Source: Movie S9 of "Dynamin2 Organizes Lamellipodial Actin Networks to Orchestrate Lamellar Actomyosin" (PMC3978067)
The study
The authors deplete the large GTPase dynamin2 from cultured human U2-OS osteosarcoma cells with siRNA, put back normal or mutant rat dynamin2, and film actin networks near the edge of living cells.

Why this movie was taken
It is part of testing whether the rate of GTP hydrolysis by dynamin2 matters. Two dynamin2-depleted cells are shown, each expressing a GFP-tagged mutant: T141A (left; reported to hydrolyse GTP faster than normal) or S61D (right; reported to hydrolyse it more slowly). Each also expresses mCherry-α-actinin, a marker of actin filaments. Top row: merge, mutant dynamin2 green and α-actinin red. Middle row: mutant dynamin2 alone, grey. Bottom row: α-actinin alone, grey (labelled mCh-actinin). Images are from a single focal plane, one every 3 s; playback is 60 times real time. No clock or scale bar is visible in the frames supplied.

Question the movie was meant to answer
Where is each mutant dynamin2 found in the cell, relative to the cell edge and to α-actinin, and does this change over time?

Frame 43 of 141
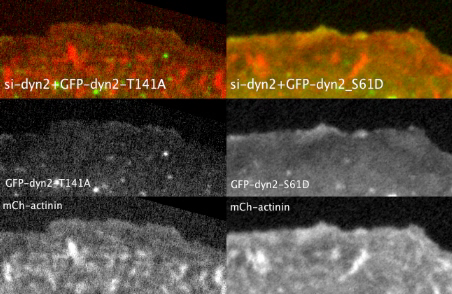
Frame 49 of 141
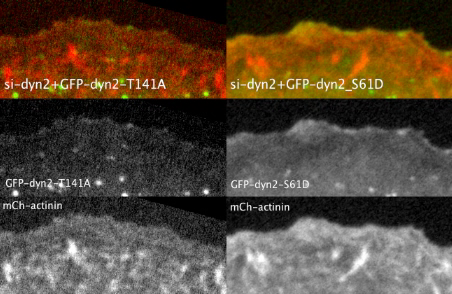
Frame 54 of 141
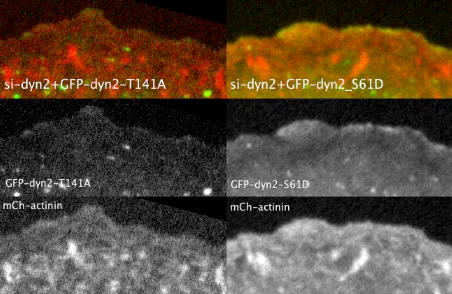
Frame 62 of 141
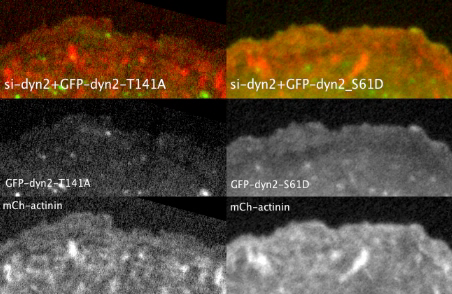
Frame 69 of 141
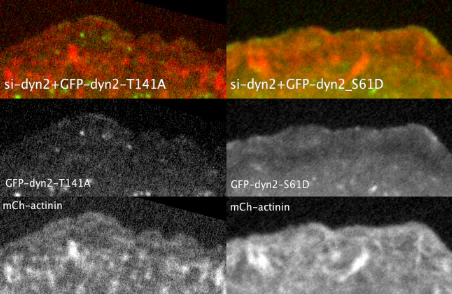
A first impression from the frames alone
S61D enrichment may travel sideways along the edge as repeated lateral waves, not only switch between sites. In the frames, the S61D strip or spot is beside the middle lobe at about frames 41-45, on the shelf toward the corner at 53-57, at the corner shoulder at 61-62 and on the outer flank at 69-73. A second series runs from the renewed lobe (89-94), along the filled dip (97-103), to the corner and flank (105). A third may run from the middle lobe's far flank (109) across its top (113-121). Each step sits next to the last and the direction is the same, whereas earlier (frames 7-27) one active zone moved the opposite way. Lateral protrusion waves are known in other spreading and migrating cells. That dynamin2 rides such a wave with slow GTP hydrolysis is inference, and it would mean the mutant exchanges quickly enough to keep up with the front. The notes call this a handover between sites; a travelling wave is a different mechanism, excitable actin assembly passing to neighbouring membrane.

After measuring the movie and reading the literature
Dynamin2 brightens on edge waves running both ways
In the one slow-mutant cell filmed, pushing-out of the cell edge spread sideways in both directions rather than one, and dynamin2 brightened where the edge was advancing, as it also did in one cell with normal dynamin2 and one with the fast mutant.

What fails comes first. The proposed one-way S61D wave is not one-way, its third run does not pass, and in this cell rim S61D timing alone is beyond surrogates for only 1 of 6 fronts. Mechanism was not testable: no actin-nucleator or Rac marker was filmed.

What holds is this. I unwrapped the edge and mapped velocity and rim intensity over all 141 frames. Both maps of the S61D cell are more slanted than surrogates without propagation (p=0.003 each). Five of six fronts pass for edge velocity: two right (frames 38-72 and 86-107) and three left (20-38, 40-52 and 117-135). The first right front and the first left front start together, as if one protrusion spread both ways. The right-hand one is built from adjacent pieces, so some site-to-site handover is likely.

Dynamin2 goes with the advance. In the S61D, WT and T141A cells rim signal correlates with edge velocity (0.65, 0.56, 0.39), far above time-shifted nulls, and is higher in advancing pixels in 16 of 16 fronts. Actinin does not do this, and two cells with diffuse dynamin2 mutants do not either, although a fixed K5E5 cell in Fig S3 has some rim. Across the three cells, velocity timing passes in 11 of 16 fronts and rim timing in 6 of 16, three left and three right. Fronts were picked by eye and p values are uncorrected.

Slanted edge velocity is present in 7 of 7 cells measured, including one depleted cell, with imperfect tracking in S4 and S6. I infer that dynamin2 marks such fronts and is not required for them.

I first thought S61D might linger behind the front because of slow hydrolysis. Accounting for velocity history, its decay time (3.0 frames) exceeds WT (1.5), but fast-hydrolysing T141A is also 3.0. That speaks against the idea.

The paper reports enrichment at advancing edges for WT and both mutants and uses only orthogonal kymographs. Fig 5 and the other figures opened show nothing along the edge. Lateral edge propagation is mapped in spreading fibroblasts in PMC2581916. What remains new is small: dynamin2 as a marker on such fronts, one cell per form.

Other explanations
1) Handover between neighbouring sites without true propagation. For: first right front is in pieces, a spot lights ahead at frames 41-45, 10 of 16 rim fronts do not pass individually. Against: whole-map slant p=0.003 in all three cells, smooth left velocity fronts. 0.17; probably a part of the first right front.
2) One-way wave special to S61D or slow hydrolysis. For: rim net slant leans right (0.049, null sd 0.027), frames 77-108 are 90% right-moving. Against: 3 left velocity fronts, WT and T141A alike. 0.03.
3) Thickness, focus or segmentation. Against: ratio, diffuse controls, GFP-defined edge; S61D was the only cell given the GFP-edge check. 0.03.
4) Dynamin2 drives the waves. Against: slanted velocity in one depleted cell and two diffuse-mutant cells; knockdown is not knockout. 0.02.

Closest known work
Nearest opened: PMC2581916. Same: edge-velocity maps with lateral propagation of edge activity (0.38 um/s; about 1.5 um/s in another analysis), losing coherence with time. Differs: spreading fibroblasts, periodic contractions, no dynamin2, faster than the rough 0.12-0.16 um/s here. It cites Dobereiner 2006, 'Lateral membrane waves constitute a universal dynamic pattern of motile cells' (not opened).
PMC3978067 (opened, source): same dynamin2 enrichment at advancing edges for WT and both mutants; no lateral analysis.
PMC10724141 (passages): mentions travelling waves of protrusion-promoting signals; Rac/Rho in protrusion-retraction cycles; no dynamin2.
PMC5762918 (passages): cortical F-BAR/actin waves, dynamin only as a possible disassembly step.
PMC7380942: search abstract only, RhoGTPase waves.
Left as new: dynamin2 (WT, S61D, T141A, one cell each) as a marker on lateral edge fronts. Absence from print rests on nine searches and is weak.

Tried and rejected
Common direction: rejected. Third run (109-121): does not pass. Lingering of S61D by slow hydrolysis: T141A is as slow, so not supported. Fixed-band rim measure: too noisy. Component slopes: merge opposite arms. Local-maximum tracker: failed on right arms. Straight-line search: links separate patches, qualitative only. Slanted-corridor timing: biased to its own slope, replaced by flat windows with surrogates. WT fronts 2R, 3R and 4R and T141A 1R failed the velocity test (p 0.090, 0.216, 0.369, 0.066). Segmentation artefacts: S4 frames 40-46, S6 control positions 290-320.

